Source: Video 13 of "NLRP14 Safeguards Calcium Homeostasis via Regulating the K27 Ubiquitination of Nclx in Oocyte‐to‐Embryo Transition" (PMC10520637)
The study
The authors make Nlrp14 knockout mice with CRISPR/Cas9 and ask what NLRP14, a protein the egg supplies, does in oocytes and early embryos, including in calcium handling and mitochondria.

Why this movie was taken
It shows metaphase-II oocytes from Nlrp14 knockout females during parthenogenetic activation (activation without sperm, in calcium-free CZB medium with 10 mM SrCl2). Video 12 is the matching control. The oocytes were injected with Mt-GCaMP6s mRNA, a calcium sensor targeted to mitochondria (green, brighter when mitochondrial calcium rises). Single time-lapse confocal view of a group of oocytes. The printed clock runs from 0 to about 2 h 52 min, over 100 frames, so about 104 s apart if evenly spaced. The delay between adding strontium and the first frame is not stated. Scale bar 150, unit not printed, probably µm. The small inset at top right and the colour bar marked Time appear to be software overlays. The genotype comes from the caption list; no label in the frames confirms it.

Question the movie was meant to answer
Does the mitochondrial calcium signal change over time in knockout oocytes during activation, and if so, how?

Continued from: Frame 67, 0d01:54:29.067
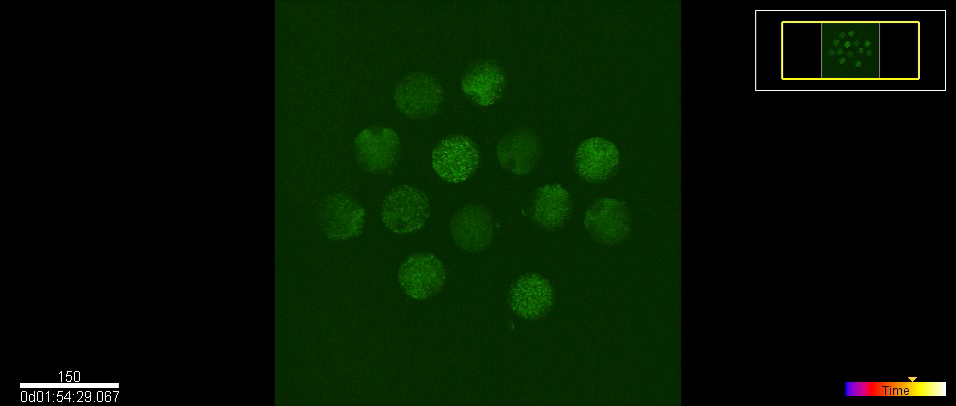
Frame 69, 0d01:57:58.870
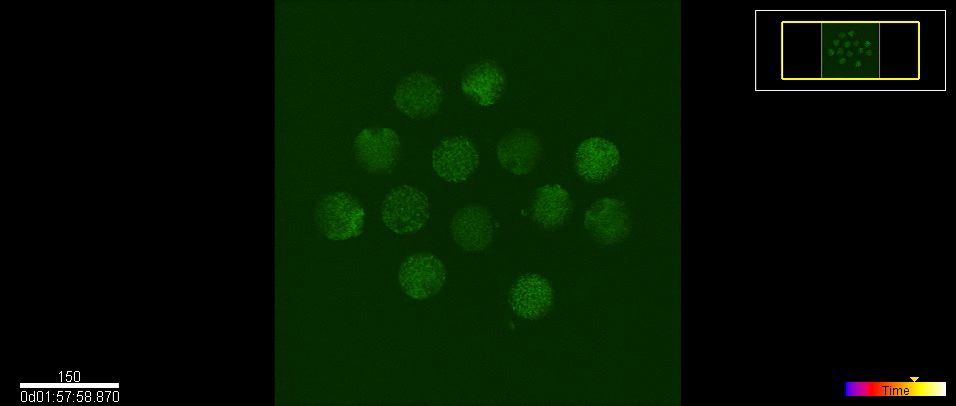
The central knockout egg below the topmost one rapidly ends its latest mitochondrial load. Mt-GCaMP6s, the brightest in the group at 114.5 min, falls clearly by 116.5 min, then barely changes by 118 min. This load lasted roughly 5 to 9 minutes, shorter than the egg's previous one, which stayed high for over ten. Store release therefore probably stopped abruptly, letting matrix efflux, likely by sodium-calcium exchange, overtake uniporter uptake. Its neighbours do not dim in step, which argues against a focus or illumination change.

The leftmost egg starts another load, brightening across its cytoplasm between 116.5 and 118 min, roughly 20 minutes or more after its last recorded pulse. Its earlier gaps were about 9 to 16 minutes, so its cycle may also be lengthening, though a brief pulse could have been missed.

The lower-left egg still has no seventh upstroke 24 to 26 minutes after its sixth, now beyond its longest earlier gap, so its store release is slowing further or stopping. No egg has divided.

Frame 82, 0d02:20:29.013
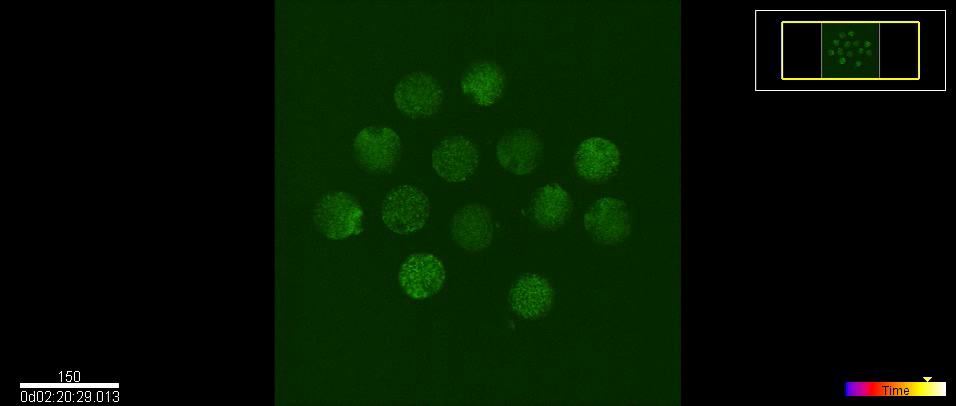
The lower-left knockout egg fires a seventh time, so the possible stop I raised was only a long pause. Its Mt-GCaMP6s eases until 134 min, then by 137.5 min is the brightest in the group and starts falling by 140.5 min. This upstroke follows the sixth by roughly 40 to 45 minutes, about double its longest earlier gap, yet the load is still strong. Its excitability or store refilling has probably slowed, while release and uniporter uptake still work.

The central egg below the topmost one refills between 125 and 128.5 min and has largely emptied by 134 min, about 16 to 21 minutes after its last upstroke, so its rhythm is holding. The leftmost egg's load has gone by 121.5 min, and another begins by 140.5 min.

The leftmost egg also shows a more distinct notch and small bulge beside its mitochondria-poor pocket. This could be a forming second polar body, but no completed division is visible.

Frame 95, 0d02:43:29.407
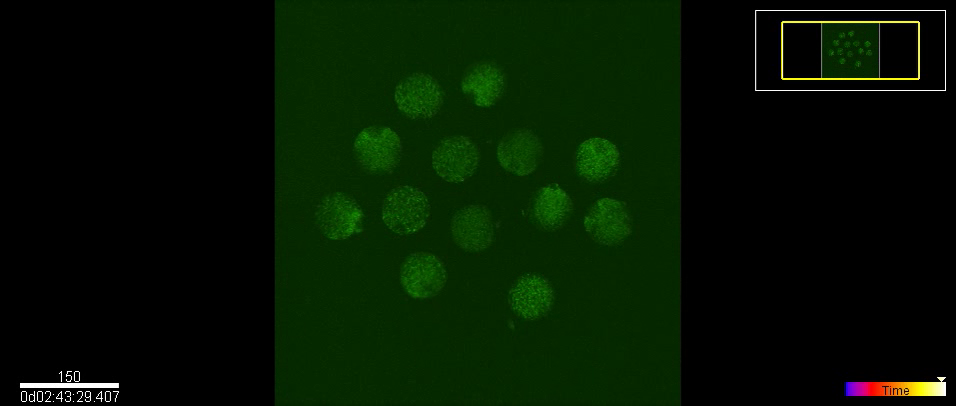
The calcium cycling of the knockout eggs is quietening: over these 23 minutes loads drain away and no egg fires a strong new pulse. In the lower-left egg, Mt-GCaMP6s falls most by about 146 min, then eases to a moderate level, as expected if store release has stopped and matrix efflux outpaces uptake. A 28 to 30 minute silence since its seventh upstroke is still within its last gap, so this need not be the end.

The central egg below the topmost one shows no load 35 to 37 minutes after its last recorded upstroke, so its rhythm, which I said was holding, has lapsed unless a brief pulse was missed. The leftmost egg's load peaks near 142 min and fades by about 146 min, settling somewhat above its earlier resting level, with no clear successor. The egg right of centre brightens modestly in the last frame, similar in size to its earlier small pulses, but one frame cannot establish another.

The topmost egg's mitochondria-poor notch looks sharper and the leftmost egg keeps its bulge. Both fit cortical remodelling during meiotic exit, but no completed polar body or division is visible.

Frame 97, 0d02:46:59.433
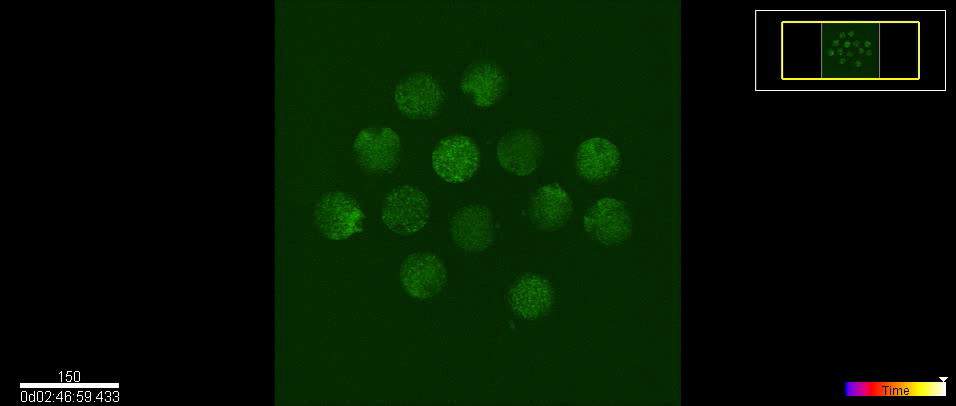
The central knockout egg below the topmost one fires again, so its calcium cycling had paused, and my earlier reading that its rhythm had lapsed was wrong. Its Mt-GCaMP6s nearly doubles between 163.5 and 165 min and is brighter still at 167 min, while its neighbours barely rise with it. This upstroke follows its last recorded one by about 35 to 39 minutes, roughly double its two most recent gaps but shorter than the hour that separated its first two. Its timing is therefore irregular rather than steadily slowing, so the time its stores need to refill, or its IP3 receptors to recover excitability, probably varies from cycle to cycle. Uniporter uptake stays fast once release begins.

The leftmost egg begins another load between 165 and 167 min, about 25 to 28 minutes after its last, strongest near its bulge, where mitochondria are probably denser. The rise in the egg right of centre is gone by 167 min, so it was a short, small pulse. The lower-left egg stays quiet. The cortical pockets persist, and no egg has divided.

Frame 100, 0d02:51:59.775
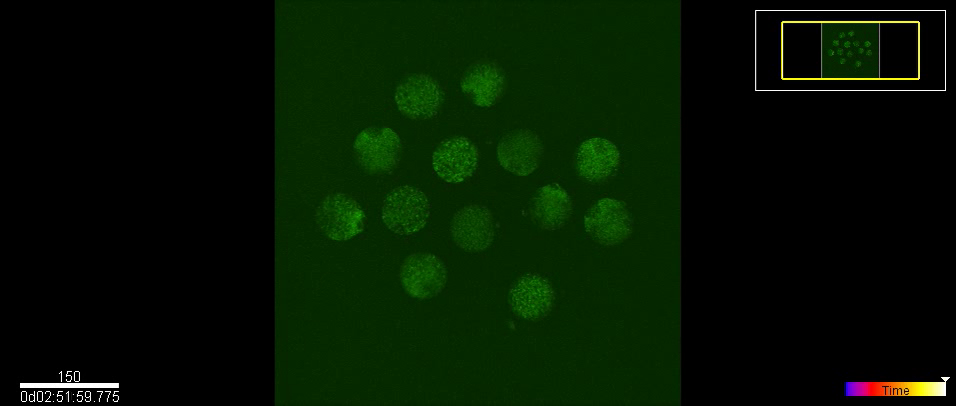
Two active knockout eggs now unload their mitochondria. Mt-GCaMP6s stays high in the central egg and the leftmost egg at 168.5 min. By 170.5 min the leftmost egg has dropped most of the way and the central egg has begun to fall; the central egg then drops further in the last frame. The leftmost egg's load lasted roughly 1.5 to 5 minutes, while the central egg turned down after 3.5 to 7 minutes. Their neighbours hold steady, so a shared imaging change is unlikely, and the overlapping falls are probably coincidence. Store release has probably stopped, letting matrix efflux overtake uniporter uptake. The leftmost egg stays brightest beside its bulge after the fall, supporting denser mitochondria there.

The lower-left egg remains quiet 36 to 38 minutes after its seventh upstroke, still within its last gap.

Over nearly three hours, then, some knockout eggs repeatedly load and empty their mitochondria, asynchronously. Intervals lengthen in the lower-left and leftmost eggs and stay irregular in the central one, while six eggs show no clear pulse. NLRP14 is therefore not absolutely required for mitochondrial uptake. No egg has visibly divided.

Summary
In normal eggs, strontium evokes repeated store release through IP3 receptors, and mitochondria take up part of each pulse through the uniporter. Here, matrix Mt-GCaMP6s in thirteen knockout eggs fades for about 20 min, by up to 45%, as it also does in unfired control eggs; then single eggs load at different times. The lower-left egg makes seven upstrokes, at about 24, 37, 46, 58, 72, 93 and 134 min, with gaps mostly widening from 9–14 to about 41 min. The central egg below the topmost one loads at about 32, 91, 109, 127 and 164 min, irregularly. The leftmost egg makes nine weaker pulses: the first lasts about 26 min, the rest only a few, and their gaps widen from about 10 to 26 min. The egg right of centre makes about five small pulses, the topmost and upper right-edge eggs one clear load each, and the dim egg beside the topmost two brief flickers. Six eggs make no clear pulse, and none visibly divides. Filling usually fits within one sampling gap; emptying starts abruptly and often ends in a slower tail. The length of store release, refilling and matrix efflux probably set this pattern.

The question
Yes, the mitochondrial signal changes, but differently in each egg. Seven of thirteen knockout eggs show rises and falls, asynchronously, and six show only slow drift. Neighbours do not follow the pulses, so imaging drift cannot explain them, although a few small shared steps (near 80 and 100 min) are imaging shifts. In the control movie, sampled at the same rate, all fourteen eggs pulse at least once: the same criterion finds 57 pulses there against about 30 here. So knockout mitochondria can take up calcium, but fewer eggs do so visibly. This is one movie per genotype with unknown sensor dose, and brief pulses could be missed. A mitochondrial signal alone cannot separate weaker uptake from rarer store release. In the cytosolic movies, knockout eggs also show fewer transients, usually two to five per egg in about 2 h 20 min against six to nine in just over 3 h in controls, so rarer release probably contributes.

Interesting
1. Neighbouring knockout eggs range from nine loads to none. Store content, IP3-receptor sensitivity or uniporter capacity may differ, or sensor dose may hide pulses. I am confident of the variation, not its cause. Imaging cytosolic and matrix calcium together, with a matrix reference protein, would locate the difference.

2. Several quiet eggs, such as the upper-left one, fade early and then brighten slowly, up to about twofold by 172 min. Some control eggs creep upward too, so this is probably not a knockout effect. Matrix calcium may rise, but continued sensor translation, matrix pH or mitochondria moving into focus could do the same. I am fairly sure of the rise and unsure of its meaning. A calcium-insensitive matrix sensor and end-point calibration would test it.

3. Mitochondria-poor cortical pockets sharpen, and in the leftmost egg signal concentrates beside a bulge. This could be spindle-linked organisation or a forming second polar body. Mitochondria look evenly spread in most knockout eggs but clumped in many control eggs, which may be a genotype or a batch difference. I am fairly sure of the pockets, not their identity. DNA, tubulin and membrane labels would show it, and whether pulsing eggs exit meiosis more often.

